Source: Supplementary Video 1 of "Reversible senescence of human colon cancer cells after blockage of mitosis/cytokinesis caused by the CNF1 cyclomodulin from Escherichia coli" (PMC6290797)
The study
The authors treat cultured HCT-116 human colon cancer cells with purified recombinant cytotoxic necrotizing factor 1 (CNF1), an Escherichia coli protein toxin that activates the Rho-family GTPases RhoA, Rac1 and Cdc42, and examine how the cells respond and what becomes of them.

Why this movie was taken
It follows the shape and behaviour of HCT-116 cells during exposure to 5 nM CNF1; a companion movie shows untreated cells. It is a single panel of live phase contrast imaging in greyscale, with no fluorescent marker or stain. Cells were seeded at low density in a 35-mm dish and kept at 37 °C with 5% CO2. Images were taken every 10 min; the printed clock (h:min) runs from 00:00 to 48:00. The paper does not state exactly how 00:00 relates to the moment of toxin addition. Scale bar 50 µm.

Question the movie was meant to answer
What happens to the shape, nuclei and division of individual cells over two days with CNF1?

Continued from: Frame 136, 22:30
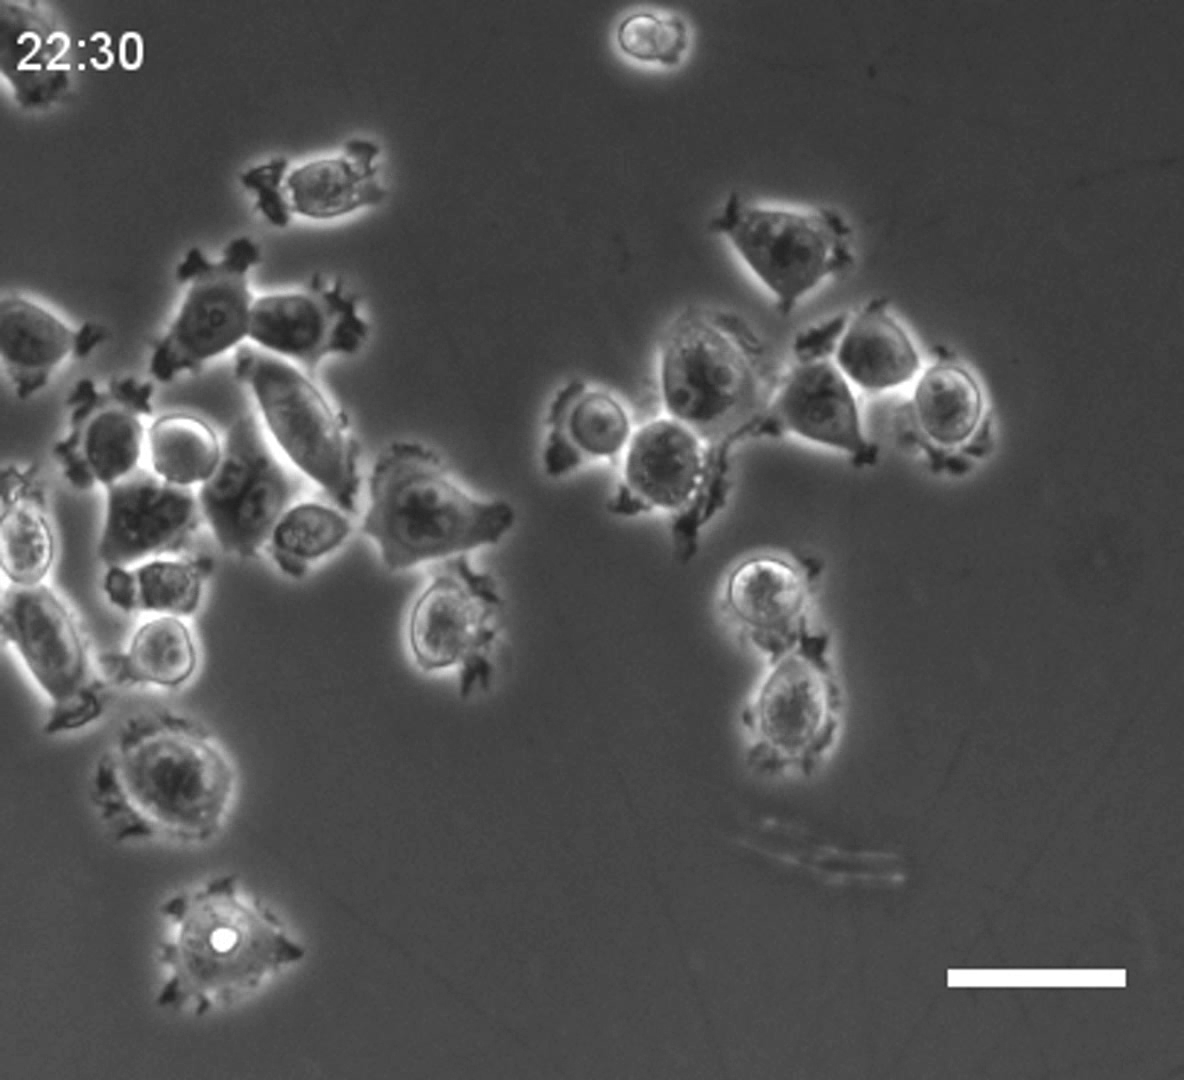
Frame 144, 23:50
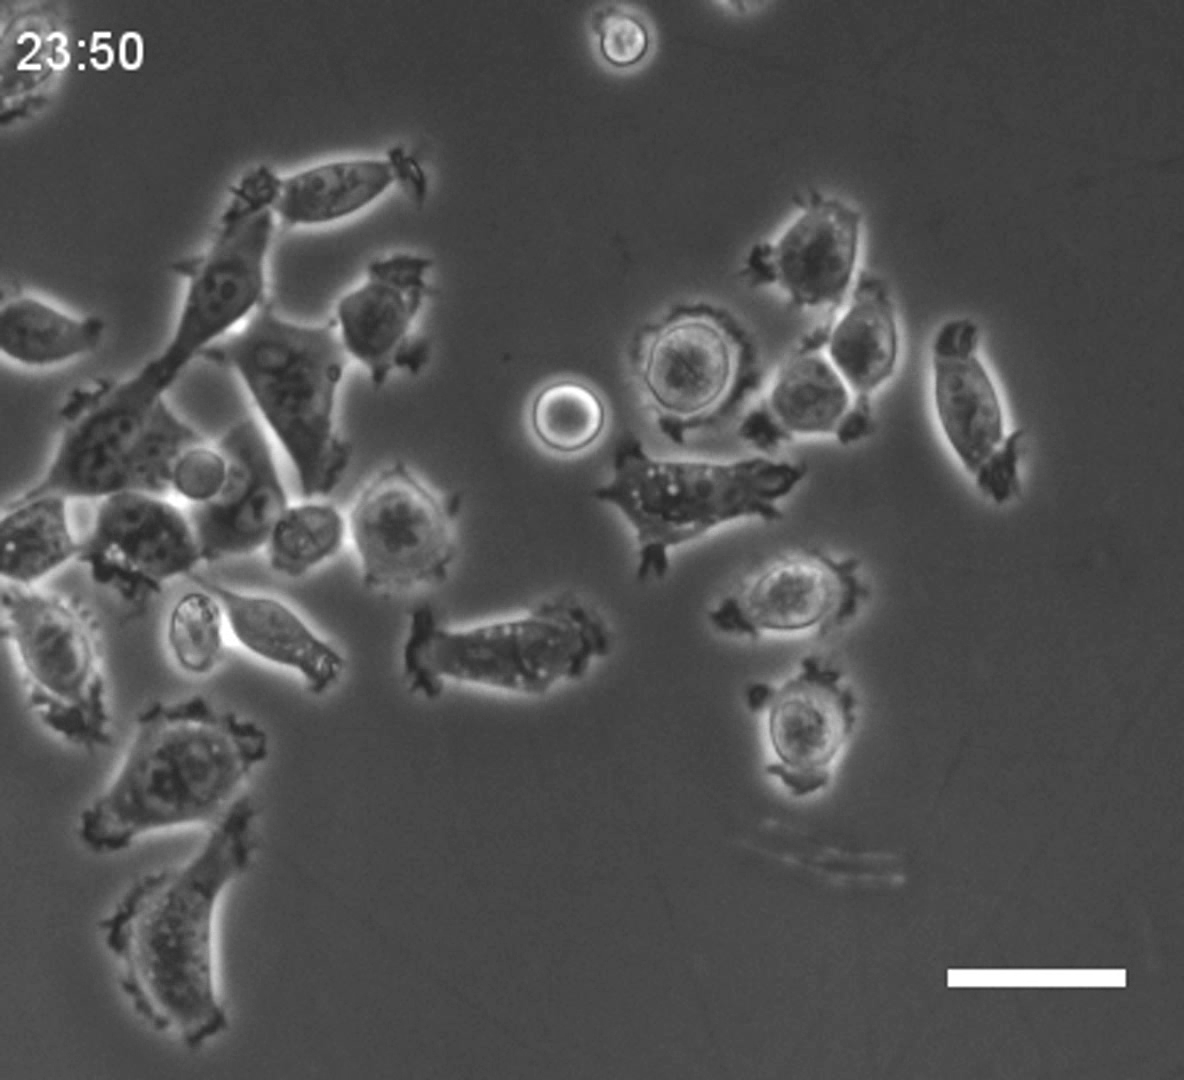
The island cell that was round at 22:30 appears to be attempting cytokinesis with an uneven result. It stays a smooth sphere through 22:40, and by 23:00 unequal bodies occupy its place: a small dark one, a sphere about 15 µm wide and perhaps a cap beside it. The sphere persists to 23:50, while the dark piece is no longer distinct by 23:20, where the neighbouring cell has become a broad sheet. A misplaced or regressing RhoA ring could do this, but cell overlap leaves fusion, true daughters or cell damage possible.

Its neighbour's two oval bodies persist side by side for 80 minutes, making a binucleate state more likely. The lowest cell flattens into a crescent and then a curved cell over 60 µm long, still undivided, supporting failed division without proving it.

The uppermost cell balls up around 23:00-23:20 and respreads alone by 23:40, again suggesting reversible contraction. Near the right-hand group, a ruffled cell becomes a smooth, refractile sphere by 23:40, perhaps entering mitosis; its fate is open.

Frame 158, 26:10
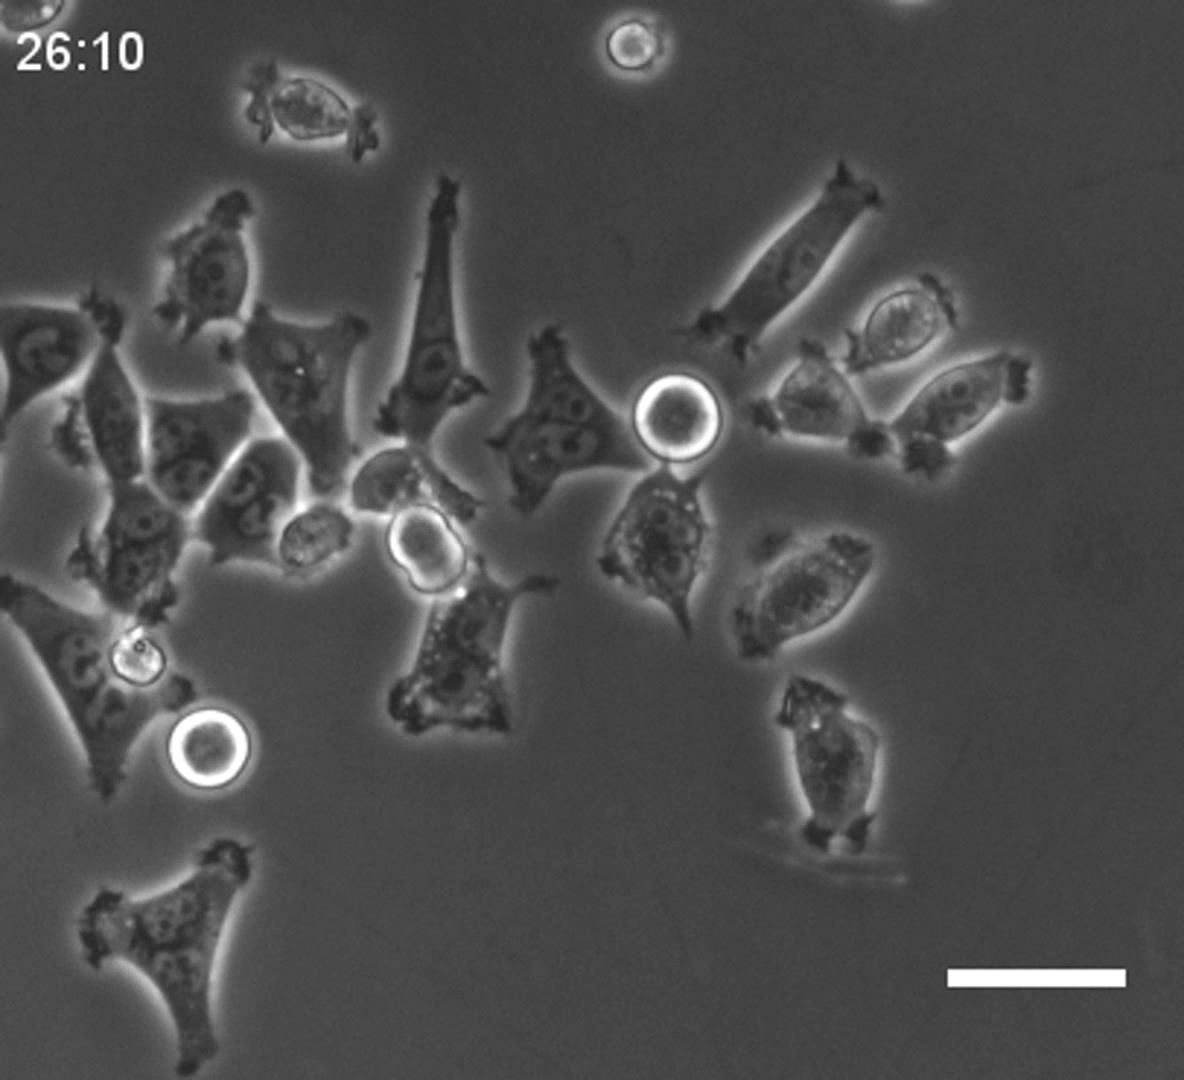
Failed cytokinesis is now visible across several cells, while entry into mitosis continues. The smooth sphere left open beside the right-hand group stays round through 24:20, then flattens by 24:40 as one cell; by 26:10 this triangular cell contains two nuclei. It most likely divided its chromosomes but not its cytoplasm. The lowest cell also now appears to hold two nuclei, strengthening the case that its earlier division failed.

Furrowing itself is not abolished, even in a cell that already has two nuclei. The broad binucleate cell beside the island becomes a smooth sphere by 25:20 and by 26:10 is pinched into two lobes. It has therefore most likely re-entered mitosis, with both chromosome sets pooled, and its equatorial actomyosin is probably constricting. Whether the daughters stay apart is open, since locked-on Rho GTPases could let the furrow regress. Two further spread cells, one apparently with two nuclei, become smooth spheres about 23 µm wide, perhaps also entering mitosis. The binucleate state therefore does not seem to stop another cycle.

The small refractile body below the island turns granular and vacuolated without respreading, so it may be dying.

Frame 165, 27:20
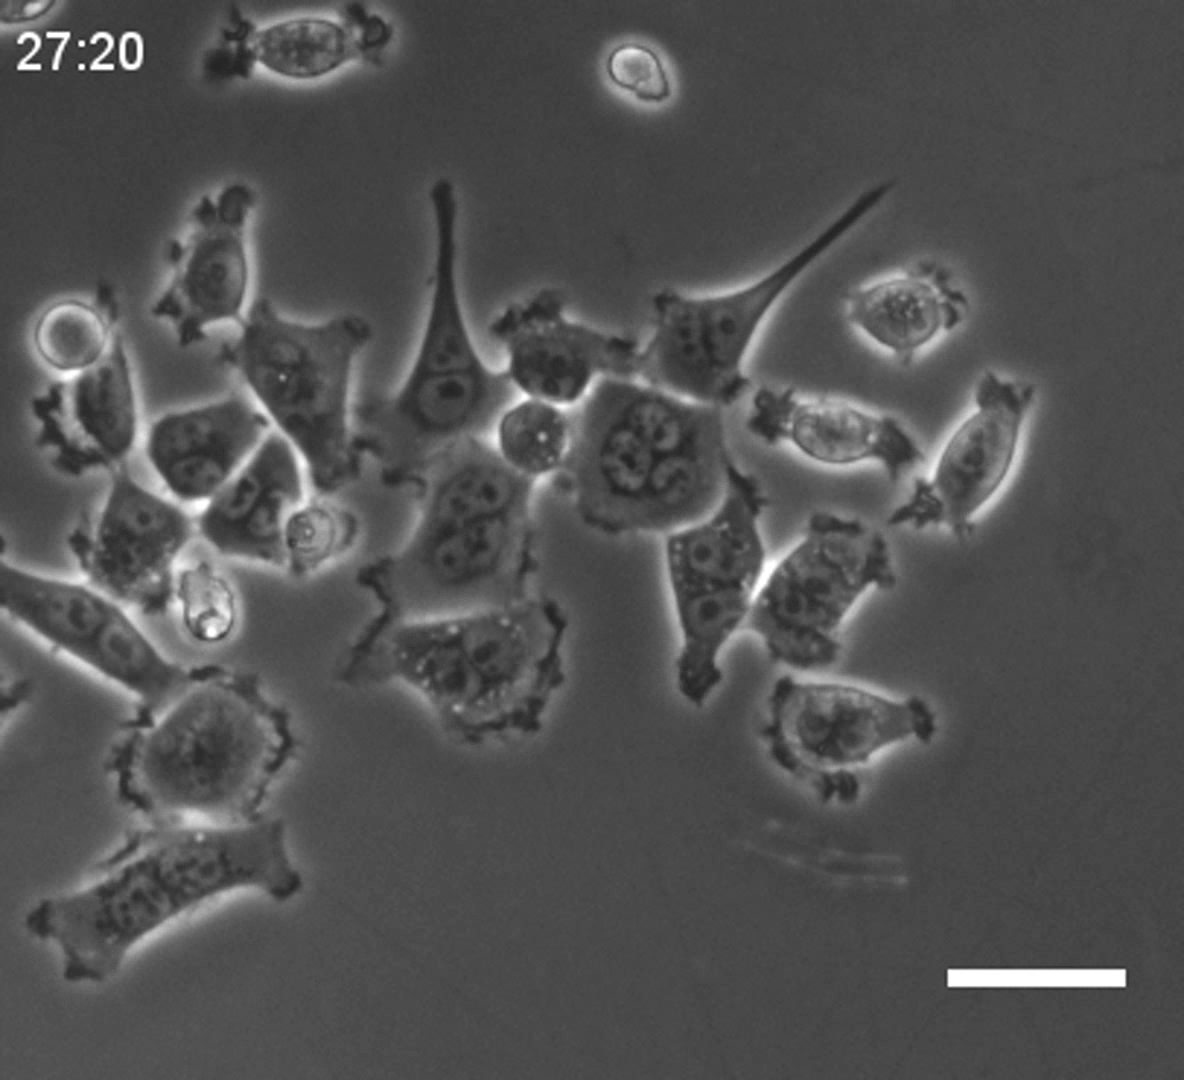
Cytokinesis now fails in plain view: the furrow in the broad cell beside the island regresses after ingressing. Its two lobes merge back by 26:20, it flattens as one cell by 26:30, and two nuclei lie side by side in it by 27:00. This cell was already binucleate, so two nuclei again suggests that its pooled chromosomes were split between two poles, each nucleus probably now carrying a doubled set. It could start a contractile ring but not finish or hold the cleavage, as expected if RhoA and Rac1 cannot be switched off locally.

The central sphere takes a different route. It stays round through 26:30, spreads without a visible furrow, and by 27:20 is a polygon over 40 µm wide with a cluster of three nuclei or nuclear lobes. If it was binucleate, as it appeared, its extra centrosomes probably built a spindle with more than two poles; one misshapen nucleus remains possible.

The lower sphere flattens after 27:00 into one ruffled disc, its nuclei still unresolved. At the island's outer edge, another cell rounds by 27:10; mitosis or contraction is open.

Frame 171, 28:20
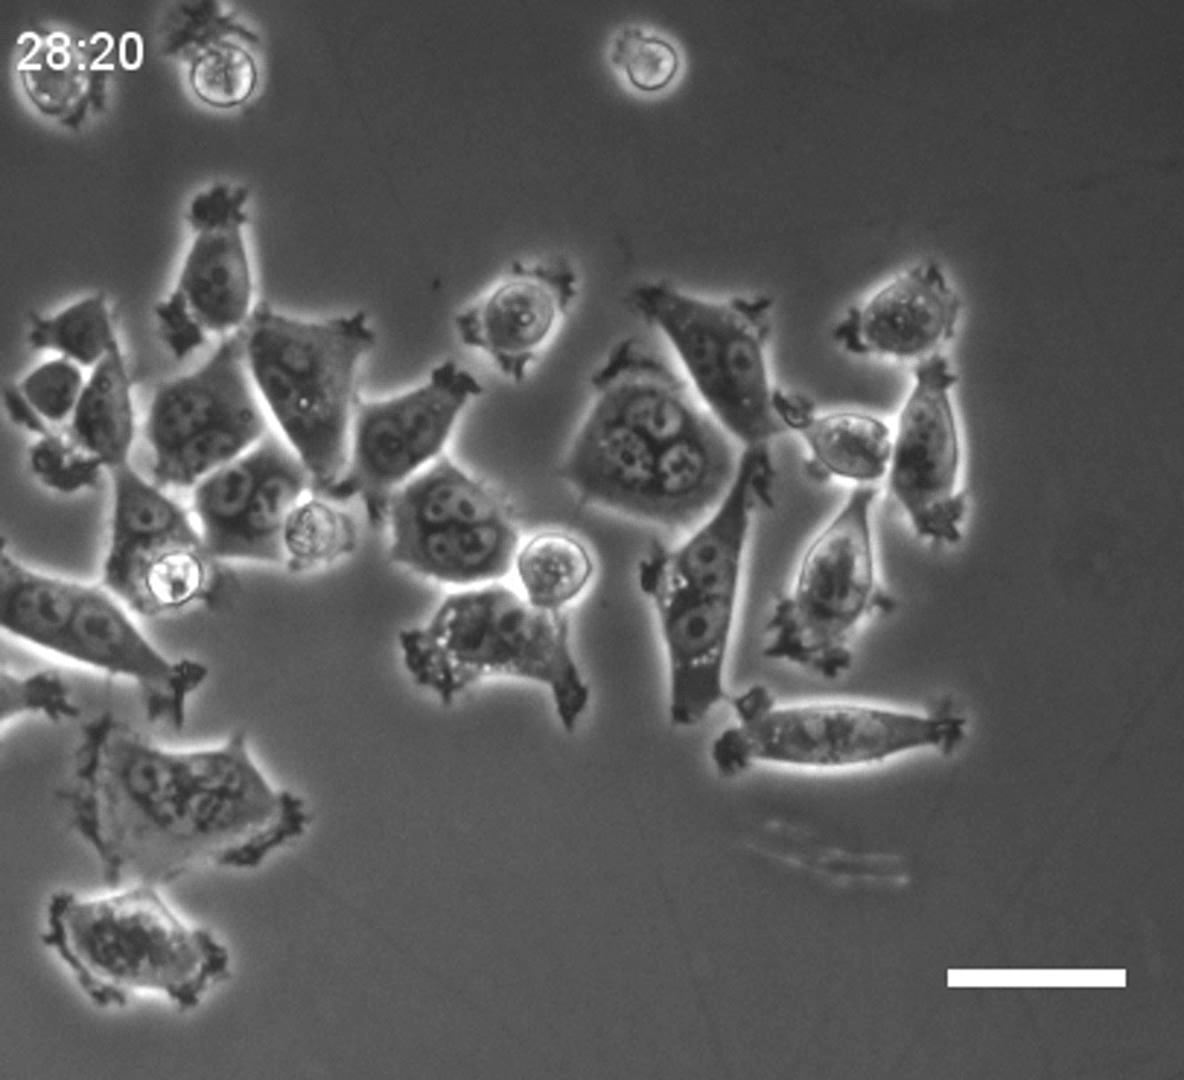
Multinucleation is now clear, yet one cell appears to cleave. The lower disc, unresolved at 27:20, spreads and exposes a cluster of several nuclei by 27:50 without dividing, so its earlier rounding was most likely another mitosis without cytokinesis. In the central polygon, at least three nuclei now have separate outlines and nucleoli, which weakens my alternative of one misshapen nucleus.

The island's outer sphere behaves differently. It stays round until 28:00, about 50 minutes, and by 28:10 two small dark cells begin to take its place, lying close together at 28:20. This cell probably completed cleavage, although regression could still follow.

Both long-tailed cells pull in their tails within ten minutes, so actomyosin contraction stays strong in these apparently binucleate cells. The granular body below the island becomes compact and bright, on or inside a neighbouring cell. In other epithelial cells, CNF1 drives ruffling-based engulfment, but simple overlap is possible here.

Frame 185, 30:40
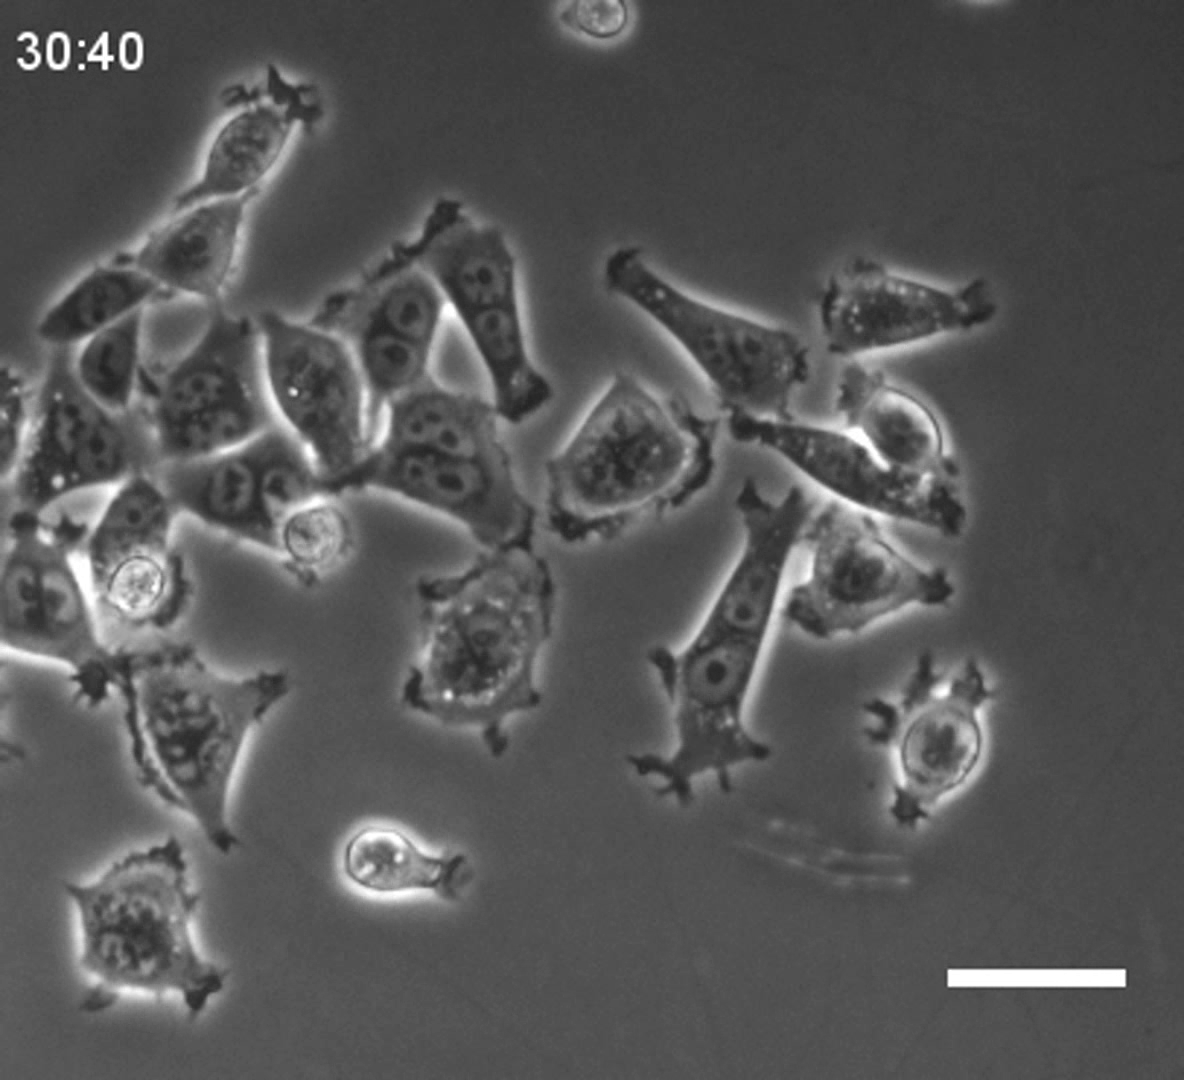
Multinucleate cells persist alongside products of apparently successful cleavage. The two small cells at the island's outer edge still look separate more than two hours on, so regression there is less likely. In the lower cell, the nuclear cluster remains together while the cell spreads and recoils. The central multinucleate polygon also compacts to a smaller, ruffled cell by 30:40 without dividing, so lost cytokinesis has not meant lost contractility. The cell beside the island whose furrow regressed stays one cell with two large nuclei.

Among the right-hand cells, one becomes nearly spherical around 29:30-29:50 and flattens alone by 30:20; this fits failed mitosis or contraction. The bottom spindle, apparently binucleate at 29:10, rounds up by 30:20, with its outcome open.

The small sphere beside the furrow-regressed cell breaks away and travels roughly 95 µm, alternating rounding with a protruding foot. It is therefore most likely a living, weakly attached cell.

The compact bright body slides to its neighbour's border at 29:10-29:50, weakening my engulfment idea in favour of surface attachment or overlap.

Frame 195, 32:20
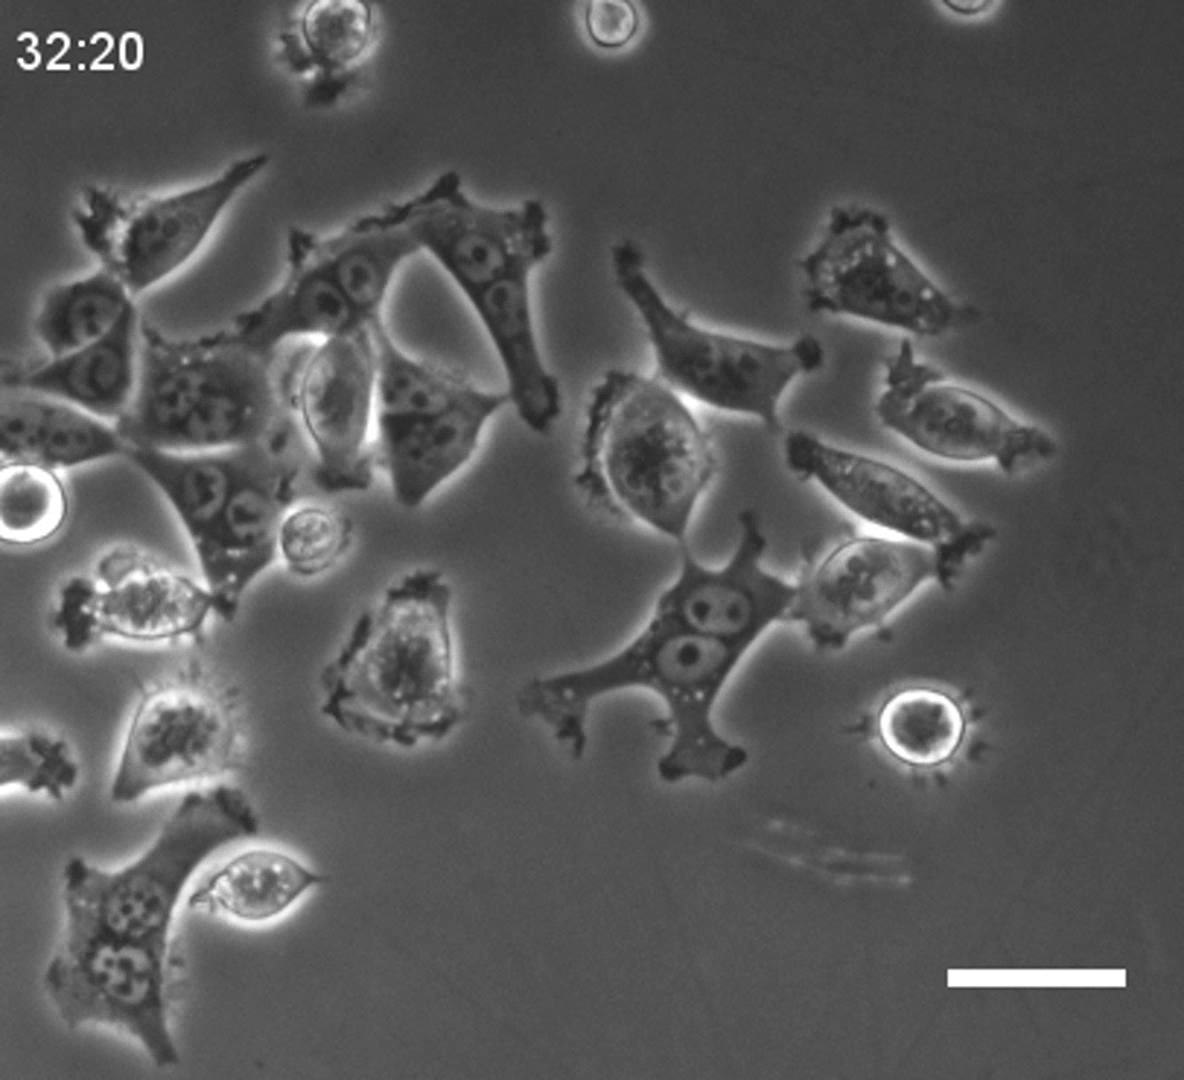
Cells that have probably failed division still contract and respread, and at least one is probably entering another mitosis. Below the right-hand group, the ruffled cell spreads at 31:00, then becomes a smooth sphere by 31:30 and stays so for 50 minutes, longer than most reversible contractions here. By 32:20 small feet ring it without a visible furrow. A second sphere, at the island's outer edge, has lasted equally long; both outcomes are open.

The long binucleate cell compacts by 31:10, then sends out four arms spanning about 80 µm, undivided. The lowest cell stretches to nearly 80 µm, exposing two large nuclei, one lobed; lobes or nucleoli may therefore have inflated some of my nuclear counts. The multinucleate cell above it contracts, respreads and contracts again within 30 minutes, consistent with RhoA and Rac1 both remaining active.

The uppermost cell breaks its contact and crawls off. The compact bright body emerges outside its neighbour at 31:00, further weakening engulfment.

